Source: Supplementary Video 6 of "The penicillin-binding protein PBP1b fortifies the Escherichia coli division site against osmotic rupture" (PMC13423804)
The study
The authors study what PBP1b, an enzyme that builds peptidoglycan, does in dividing E. coli. Cells make two forms: alpha, with a longer cytoplasmic N terminus, and gamma, which starts 46 codons later. R6E is the alpha form with arginine 6 changed to glutamate.

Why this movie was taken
To compare the motion of single PBP1b molecules. Three panels, left to right: Alpha, Gamma, R6E. Each PBP1b form is a Halo fusion sparsely labelled with the dye JF549 (red spots, apparently; the caption does not name this colour). Lines are tracks coloured by mean speed (blue slow, red fast), so a red line and a red spot mean different things. Green is ZapA-sfGFP, marking the division machinery; it and the grey bright-field image are single reference images taken after each recording. Live cells on agarose at 37 °C, TIRF microscopy, recorded at 20 Hz with 2 × 2 binning. Printed clock 0 to 30 s; about half of the 601 frames appear to be duplicates. Scale bar 0.5 µm.

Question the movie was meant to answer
How do single molecules of each PBP1b form move, at the ZapA-marked site and elsewhere in the cell, and do the forms differ?

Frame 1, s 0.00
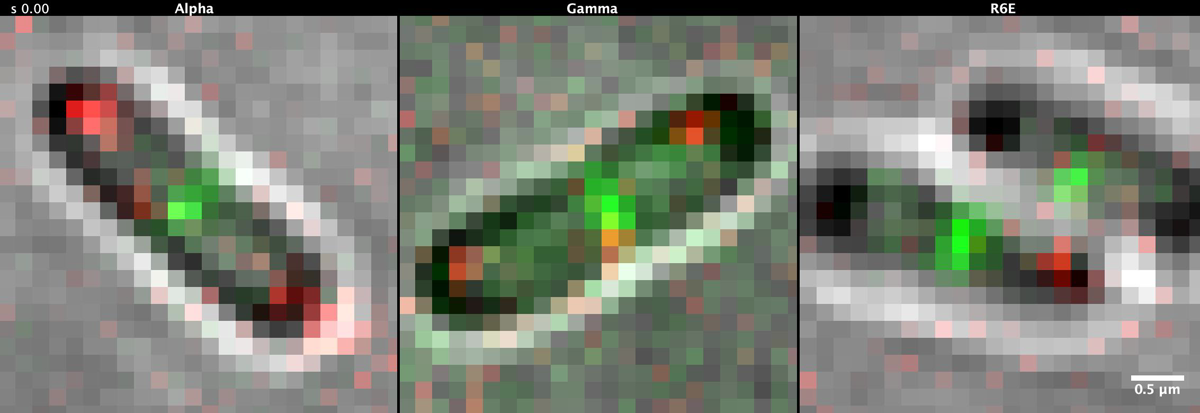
These E. coli cells are building the peptidoglycan wall that lets them withstand turgor. PBP1b is anchored in the inner membrane by a single helix. Its periplasmic domains polymerise glycan strands and crosslink their peptides, helped by the outer-membrane lipoprotein LpoB, while its short N terminus faces the cytoplasm. At division, FtsZ filaments, bundled by ZapA, organise the septal synthases at midcell. In earlier work, PBP1b molecules either diffuse along the membrane or become nearly immobile, the latter usually read as binding to partners or active synthesis. Gamma lacks the first 45 residues and R6E reverses one charge within them, so the comparison asks whether alpha's cytoplasmic tail affects where and how long molecules are held.

ZapA is concentrated near midcell in the alpha and gamma cells and in both R6E neighbours, so each has assembled a division site, though no deep constriction is evident. Sparse labelling reveals only a few PBP1b molecules. Alpha has its strongest signals toward the two poles and a weaker one beside ZapA; gamma has one overlapping the edge of the ZapA band and others toward the poles; R6E has one between midcell and a pole. No tracks exist yet, so this overlap cannot distinguish binding from passage.

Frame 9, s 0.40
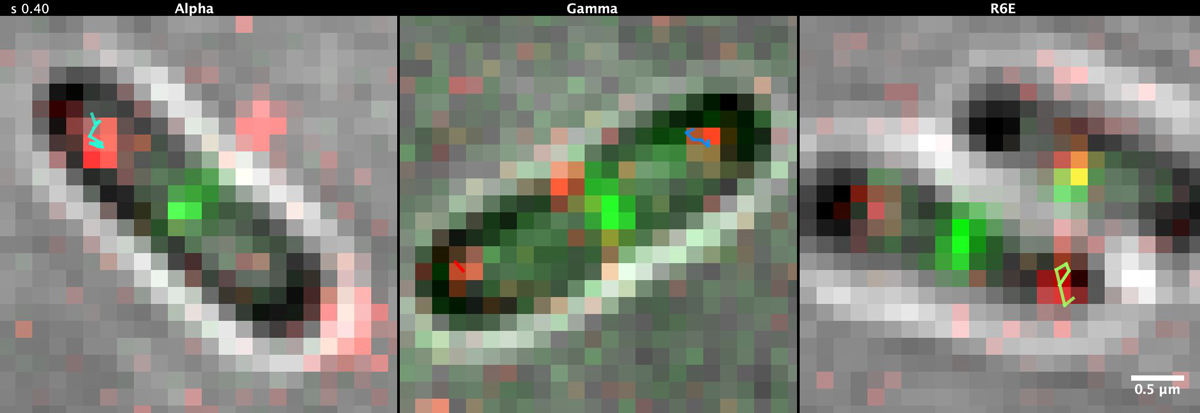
PBP1b molecules of all three forms are moving within the inner membrane, and the first tracks lie near poles rather than at the division site. The alpha molecule wanders about 0.3 µm toward midcell in 0.4 s, then lingers over its last few steps. One gamma molecule stays within about 0.2 µm and is coded slow, while another at the opposite pole is coded fast, but from a single step. The R6E molecule doubles back over roughly 0.4 µm. Such irregular paths suggest diffusion, with slower stretches probably reflecting temporary binding or crowding; polar curvature hides some of the movement.

Gamma's signal at the end of the ZapA band dims after the first frame but stays above background at the same place, untracked, so this molecule may be held there rather than passing. Alpha's signal beside ZapA does the opposite: it spreads onto the band at 0.10 s and is gone by 0.20 s. By 0.40 s another gamma signal lies beside the ZapA band, and one overlaps ZapA in the R6E neighbour, both untracked. With so few molecules, differences within a form are as large as those between forms.

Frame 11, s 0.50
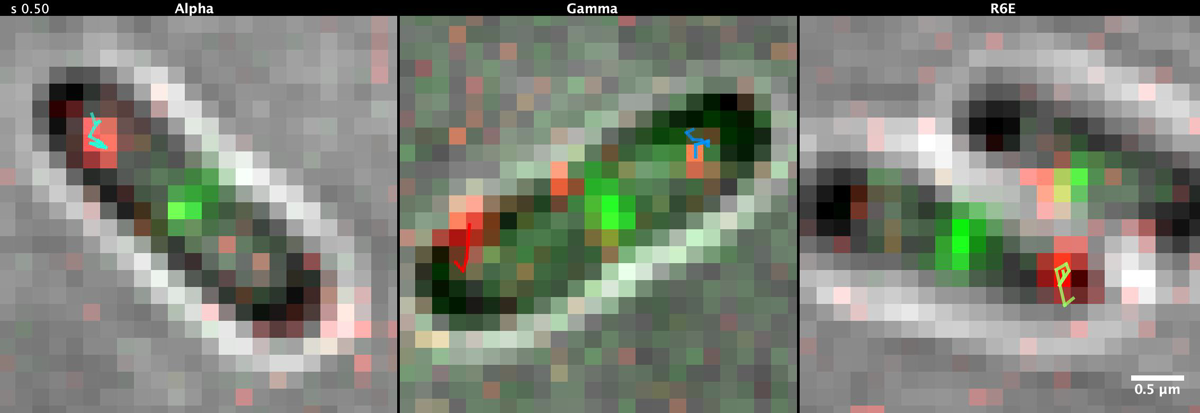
One gamma molecule is now moving rapidly through the inner membrane while another in the same cell stays confined, so a single PBP1b form shows both behaviours at once. The molecule near one pole turns and travels about 0.4 µm along the cell's flank within 0.1 s, giving its fast coding more support than the earlier single step did. Such a jump fits free diffusion of a membrane-anchored protein not held by the wall or by partners. Near the opposite pole, the slow gamma molecule adds only short steps, probably through a transient hold, though motion around the curved envelope could be hidden.

Alpha's molecule also lingers, its track barely extending, and R6E's remains near its pole. In the R6E neighbour, the untracked signal that overlapped ZapA now lies mostly beside it, which weakens the case for stable capture there, although it could be a different molecule. Gamma's untracked signal beside the division plane persists more faintly. No tracked molecule has yet reached ZapA.

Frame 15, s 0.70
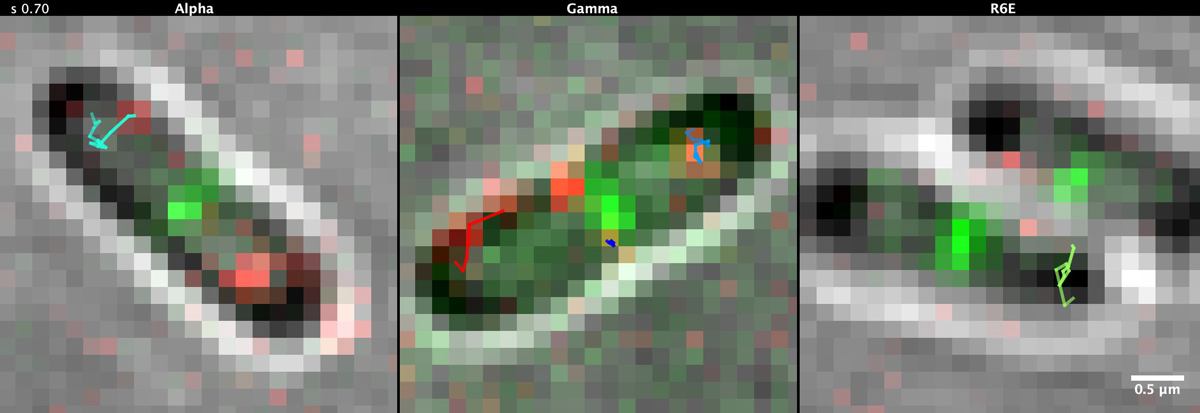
A gamma PBP1b molecule appears to be held at the division site, and now gets the first track there. It lies at the end of the ZapA band, where ZapA meets the cell's flank, and moves less than about 0.1 µm between 0.60 and 0.70 s. Fluctuating signal has stayed at this spot since the start, so it may already have been held for 0.7 s. Binding to septal partners or engagement with the wall could hold it, but a dim, nearly still signal cannot show synthesis. Gamma's fast molecule adds another jump of roughly 0.3 µm by 0.60 s, and then its track stops. The strong signal beside ZapA at 0.70 s could be this molecule or a different one.

Alpha's lingering molecule moves about 0.4 µm across the cell, so its pause was temporary. R6E's moves away from its earlier loops and its signal fades, through bleaching, blinking or leaving the illuminated zone. In the R6E neighbour, the signal beside ZapA lies nearer the pole at 0.60 s. If this is one molecule, it visited the site for only about 0.1 to 0.2 s and moved off.

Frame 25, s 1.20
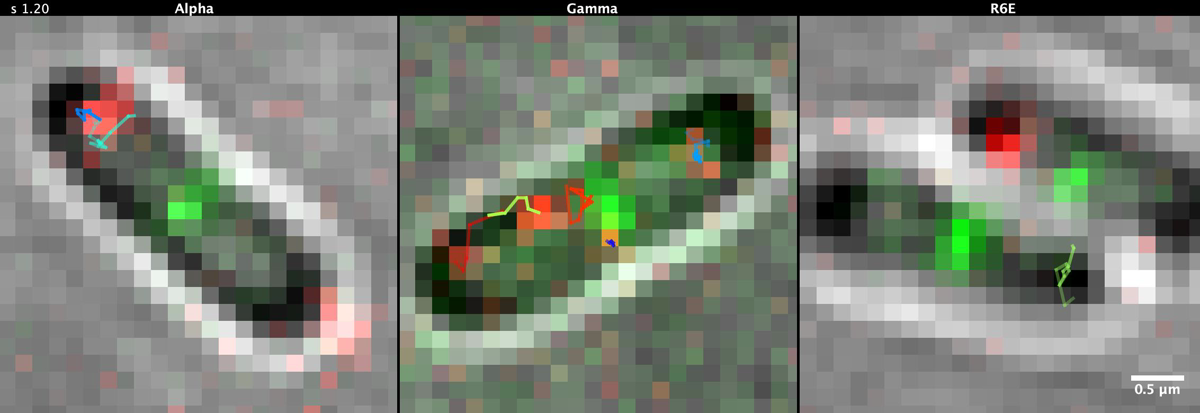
Gamma PBP1b now shows two behaviours at the same division site: one molecule stays held while another visits and keeps moving. The held one, where ZapA meets the cell's flank, adds almost no track steps after 0.70 s, but its signal stays in place. With the untracked signal seen there from the start, this makes about 1.2 s of confinement, so binding is more likely than a chance pause, though that is not proof of synthesis. The molecule first seen beside ZapA at 0.70 s now has its own fast track. It loops over roughly 0.3 µm, overlaps ZapA around 1.00 to 1.10 s and is off the band by 1.20 s, so reaching the site did not ensure capture. Another gamma molecule covers about 0.5 µm along the flank toward midcell.

Near alpha's pole, a new slow track stays within about 0.2 µm, so slow motion is not limited to division sites. An untracked alpha signal shifts toward ZapA but disappears by 1.10 s without reaching it. R6E's track has stopped; its neighbour's polar signal comes and goes, untracked.

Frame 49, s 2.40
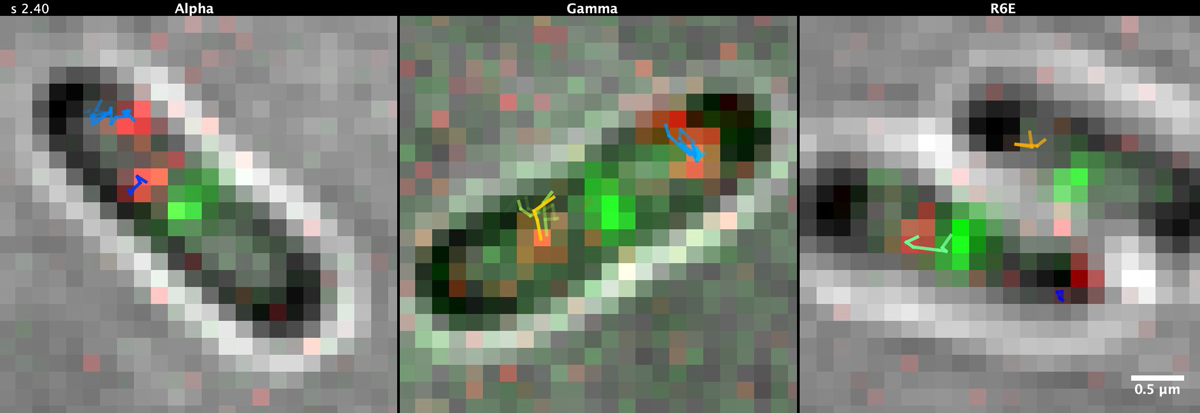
R6E PBP1b also reaches the division site but is not kept there. A signal on the edge of the ZapA band at 2.10 to 2.20 s is already about 0.3 µm away by 2.30 s and stays off the band, toward a pole, at 2.40 s, as expected for diffusion or a very brief contact. Near the other pole, another R6E molecule stays within about 0.1 µm for a few steps around 2.00 s, so R6E can still be nearly immobile, perhaps bound to the wall or partners. One in the neighbouring cell moves fast.

Alpha now has a slow molecule close to ZapA from 2.20 s, though beside the band rather than on it. Its slow polar molecule has drifted toward the flank, spreading its path over about 0.4 µm.

Gamma's held septal signal persists at one spot until 2.20 s, well after its track stops, and is gone by 2.30 s. If it is one molecule, it was held for at least 2.2 s; the sudden loss fits bleaching, blinking or release. Near gamma's pole the slow track now wanders about 0.4 µm, but signal also remains at the original spot, so a second molecule has probably been linked to one that is still held.

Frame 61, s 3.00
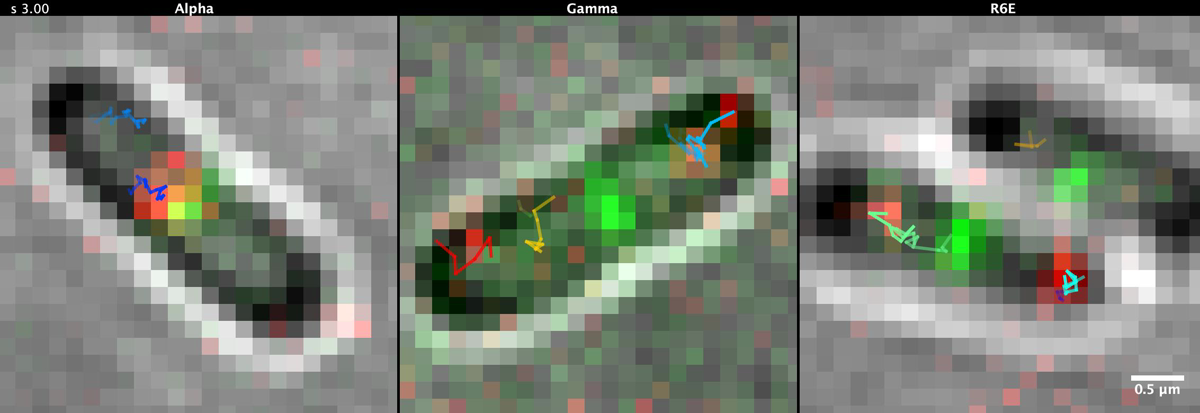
Two alpha PBP1b molecules now converge on the division site. The slow one beside ZapA works toward the band in short steps, covering about 0.3 µm overall. Meanwhile the former polar one moves about 0.6 µm along the cell from 2.00 to 2.60 s, loses its track, and its signal merges with the first at ZapA's edge by 2.70 to 2.80 s. Signal overlaps ZapA from 2.80 s, and by 3.00 s it is broad enough to hold both. Weak binding to septal partners could slow them there, but so could crowding; from here one molecule cannot be followed securely.

R6E's molecule keeps moving away, ending about 0.8 µm from where it was first tracked beside ZapA, after dawdling midway. This strengthens the reading of a brief visit. Near the other pole, a new R6E track stays within roughly 0.3 µm where the slow one was; it may be the same molecule, now less tightly held.

Gamma shows a new fast molecule near one pole, making steps of about 0.4 µm. Its slow polar track jumps poleward at 3.00 s, but signal remains behind, again pointing to two molecules linked as one.

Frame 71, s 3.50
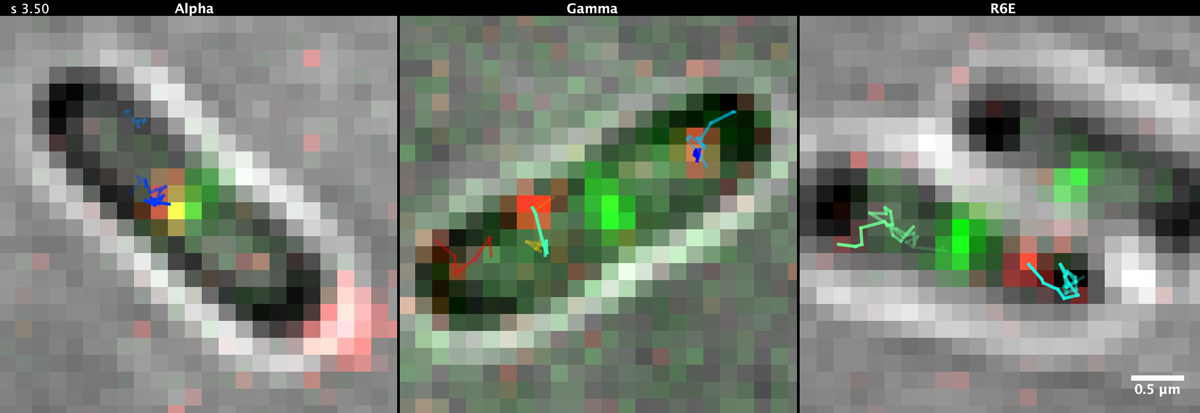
Alpha PBP1b lingers at the edge of the division site, whereas gamma and R6E molecules elsewhere switch from near-stillness to movement. Alpha's slow molecule has now stayed within roughly 0.3 µm for 1.3 s. Its signal lies mainly beside ZapA at 3.20 to 3.40 s and overlaps it again at 3.50 s, which suggests repeated weak contacts or crowding more than firm capture, though a second molecule could contribute.

A gamma molecule between pole and midcell barely moves from 3.20 to 3.40 s, then jumps about 0.4 µm to the flank by 3.50 s. The R6E molecule near the pole similarly breaks out of its loops and travels about 0.5 µm toward ZapA without reaching it. Both probably reflect release from a transient hold, and mean-speed coding blurs such switches.

Gamma's slow polar signal starts a new track confined within about 0.1 µm, strengthening the suspicion that the earlier poleward jump joined two molecules.

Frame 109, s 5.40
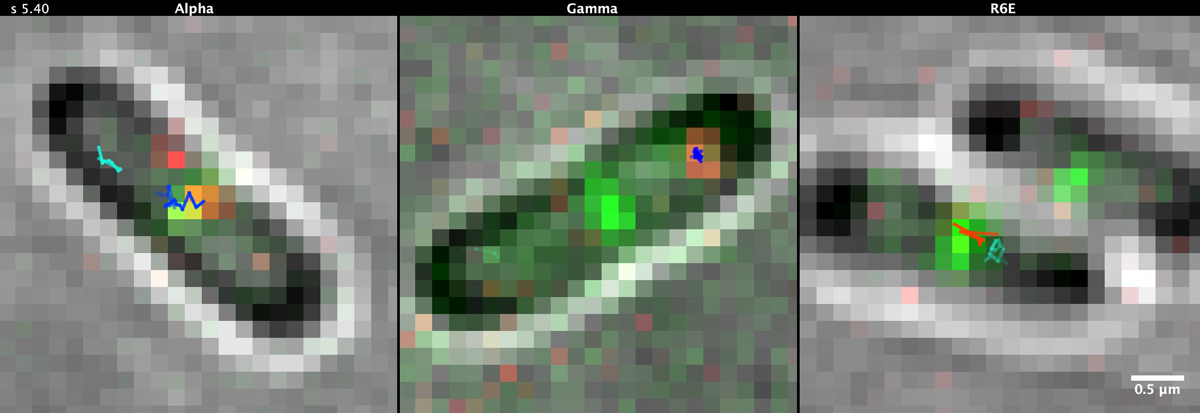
Alpha PBP1b now works its way onto and across the division site while at least one alpha molecule leaves it. Signal overlaps ZapA repeatedly from 3.50 s. From 4.60 s it stretches away from the band; by 4.90 to 5.00 s one molecule is about 0.6 to 0.8 µm away, on its own short track, while another remains at the band. The slow track crosses to the band's far side between 5.10 and 5.40 s, and a second signal lies close by then too. That favours repeated weak binding in the septal zone over fixed anchoring. With two molecules mingling there, the 3.2 s since the track began need not belong to one of them.

R6E's molecule that left its pole appears to reach ZapA's edge by 3.80 s. A track there covers only about 0.3 µm until about 4.40 s, so R6E can also loiter. A fast track then shuttles over the band at 5.10 s, its signal nearly gone by 5.40 s; capture is still not evident.

Gamma's released molecule runs roughly 0.7 µm toward the pole by 3.80 s, turns back, and is lost by 4.40 s. Gamma's other polar molecule stays within about 0.2 µm for about 2 s, probably bound to wall or partners, so prolonged holding does not require the septum.

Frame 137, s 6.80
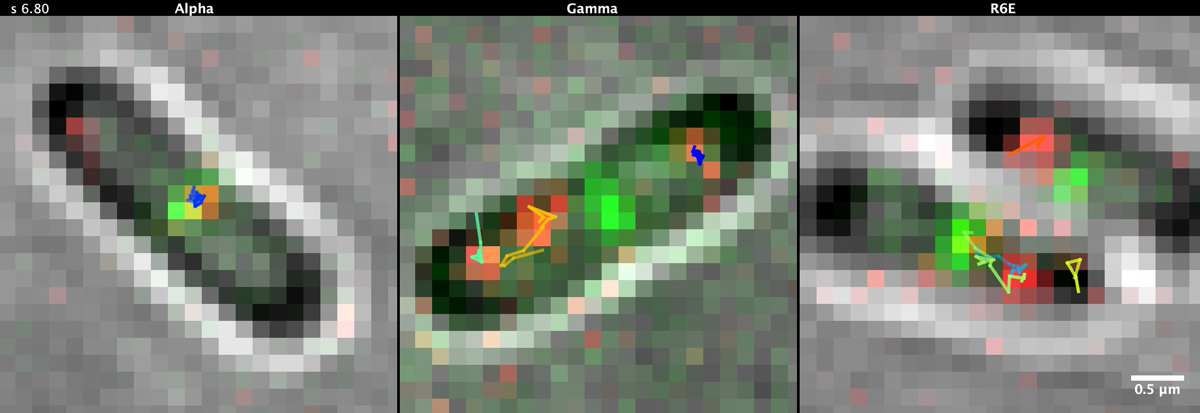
Alpha PBP1b is now held more tightly at the division site, after wandering across it earlier. From about 5.60 s its steps stay within roughly 0.1 to 0.2 µm on the band's far side, where before they spread over about 0.2 to 0.4 µm, and its signal overlaps ZapA throughout. This shifts the weak-binding reading toward a more stable hold, probably by septal partners or the wall. The hold itself is about 1.2 s old. The whole stay since 2.20 s would be about 4.6 s only if the track kept to one molecule, and a second signal merges with it again around 6.10 to 6.40 s.

R6E does the opposite twice. One molecule dwells briefly at ZapA's edge from 5.60 s, then travels about 0.5 µm away by 6.10 s. Another starts on the band and leaves similarly by 6.60 s. R6E therefore reaches the site, but these contacts do not last.

Gamma's polar molecule remains held, while a fast one in the other half runs about 0.7 µm toward midcell without reaching ZapA. Mobile and held gamma molecules still coexist.

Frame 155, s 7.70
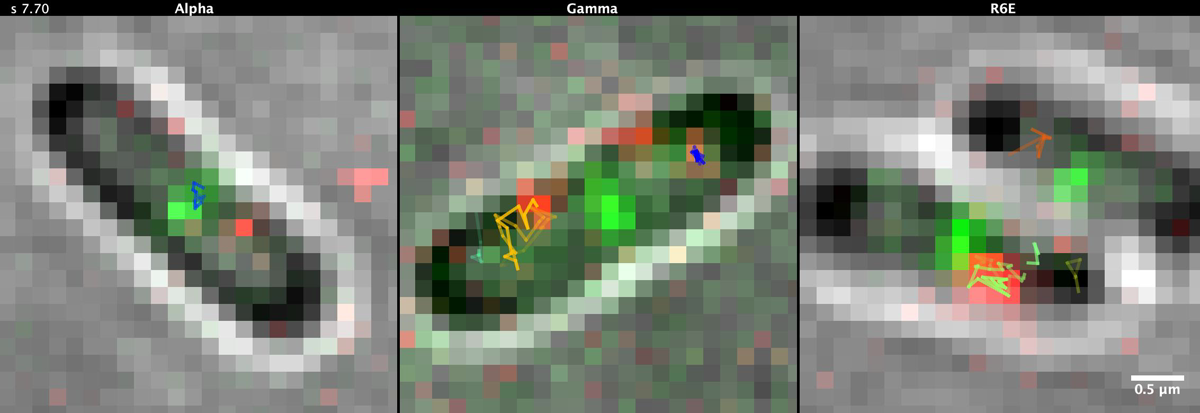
Alpha PBP1b's long stay at the division site ends, as far as we can follow it. Its last signal shifts toward the flank side of the ZapA band at 7.10 s and is gone by 7.20 s. Release, bleaching or blinking could explain this. About 5 s is therefore the length of observation, possibly shared by two molecules, and not a measured binding time. The alpha signal that appears beyond the band at 7.70 s, after a gap, could be the same molecule or another.

R6E's latest departure is not final: the track turns back toward ZapA by 7.10 s and then zigzags within about 0.4 µm beside the band. The molecule seems loosely confined there, perhaps by weak contacts or crowding, without settling on ZapA.

A fast gamma molecule roams about 0.7 µm within one cell half, approaching ZapA again but not reaching it, as expected for diffusion. Gamma's polar molecule stays held throughout, while an untracked one nearby moves along the flank from 7.40 s.

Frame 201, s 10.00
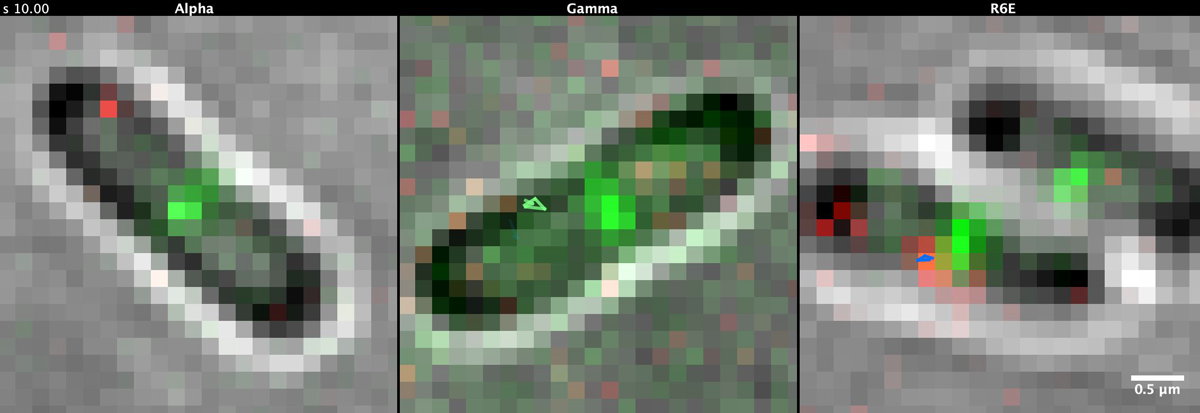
R6E PBP1b can pass the division site and also be nearly immobile beside it, so the R6E change does not abolish slow motion there. The loosely confined molecule works toward ZapA by 8.10 s, and by 8.40 s a track runs about 0.4 µm past the flank end of the band and knots briefly beyond it, while another moves fast alongside. Both signals are then lost. By 10.00 s a new R6E track stays within about 0.2 µm at the band's edge, its signal overlapping ZapA. This weakens my contrast with alpha, but the hold spans under about 0.4 s so far, so weak binding and a chance pause both remain possible.

Gamma's long-held polar molecule has no further steps after about 8 s. An untracked gamma signal overlaps ZapA at 9.20 s but is gone by 9.60 s, favouring a brief visit.

Alpha yields only a short track between pole and midcell, and no new ZapA hold is evident. With so few fluorescent molecules, that absence does not mean the site lacks alpha.

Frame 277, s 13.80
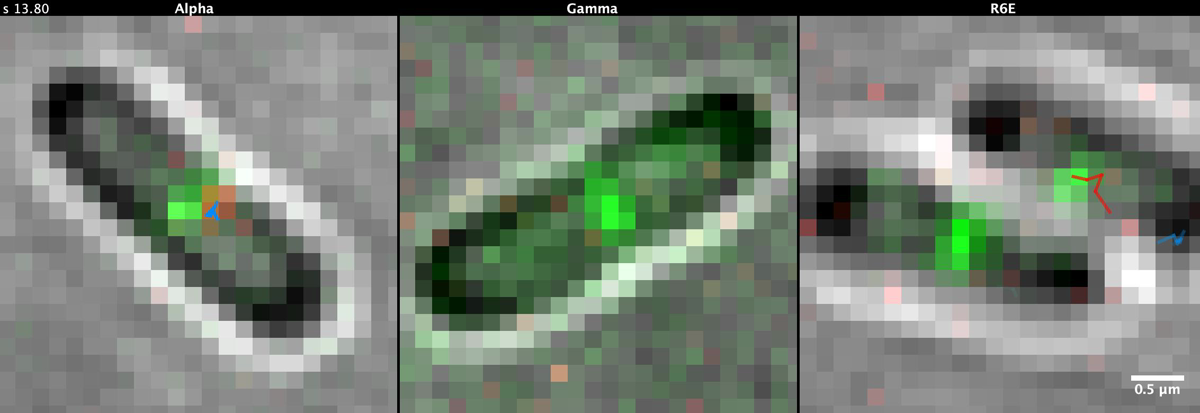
R6E PBP1b can stay around the division site for longer than its earlier brief contacts suggested, though it is not held firmly. If the successive tracks follow one molecule, it works from one side of the ZapA band to the other by 10.60 s, overlaps ZapA strongly at 11.20 s and loops within about 0.4 µm at 11.90 s. By 12.60 s its path leads roughly 0.5 µm away and its signal is lost. About 2 s of loitering suggests repeated weak binding or crowding, further weakening my contrast with alpha. In the R6E neighbour, a fast track crosses ZapA's edge at 13.30 to 13.40 s, so passage without capture also occurs.

Alpha signal overlaps ZapA at 10.90 s and lingers at its edge until about 11.70 s, with two short, slow tracks; another forms on the band's opposite side at 13.60 to 13.80 s. These favour repeated short-range holding, but gaps prevent calling them one molecule. Another alpha molecule lingers near a pole.

Gamma appears to pass the division plane without stopping. An untracked signal in one cell half nears ZapA by 11.20 s, overlaps the flank end of the band at 11.40 s and lies just beyond it at 11.50 s, as a freely diffusing molecule would. It is then lost, and little gamma signal follows, so its later absence from ZapA is uninformative.

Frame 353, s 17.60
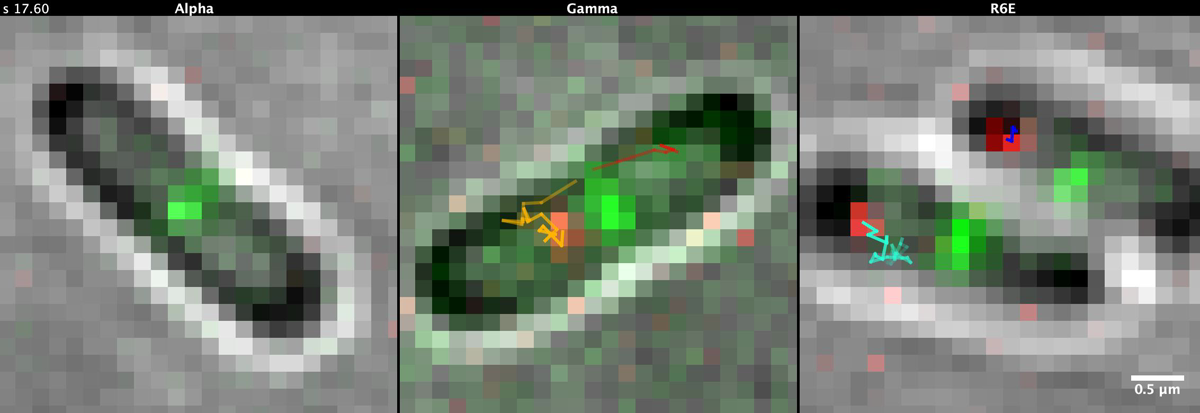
Gamma PBP1b passes the division plane again without being kept there. A gamma molecule followed from about 15.0 s drifts along the flank to the end of the ZapA band by 16.20 s, and dim signal lies just beyond it at 16.40 s. A fast track then runs about 0.7 µm into the other cell half by 16.80 s. If these are one molecule, it crossed the plane, as expected for diffusion with slower stretches. The track that then heads back into the first half is not its return: at 16.80 and 16.90 s gamma signals are present on both sides of ZapA, so at least two molecules are involved. The one in the first half loops between midcell and the pole; the other drifts back toward ZapA by 17.30 s and is lost. Gamma's visible pool is thus not exhausted; molecules can recover from blinking or enter the illuminated zone.

R6E alternates between fast and confined motion: one molecule runs toward the pole by 15.00 s, and a later one loops within about 0.3 µm at the flank before moving poleward by 17.60 s. In the neighbour, R6E loiters beside ZapA around 14.40 to 15.00 s, and by 17.60 s one is nearly still at a pole, far from ZapA.

Alpha's signal at ZapA's edge is gone by 14.40 s, leaving release and bleaching indistinguishable.

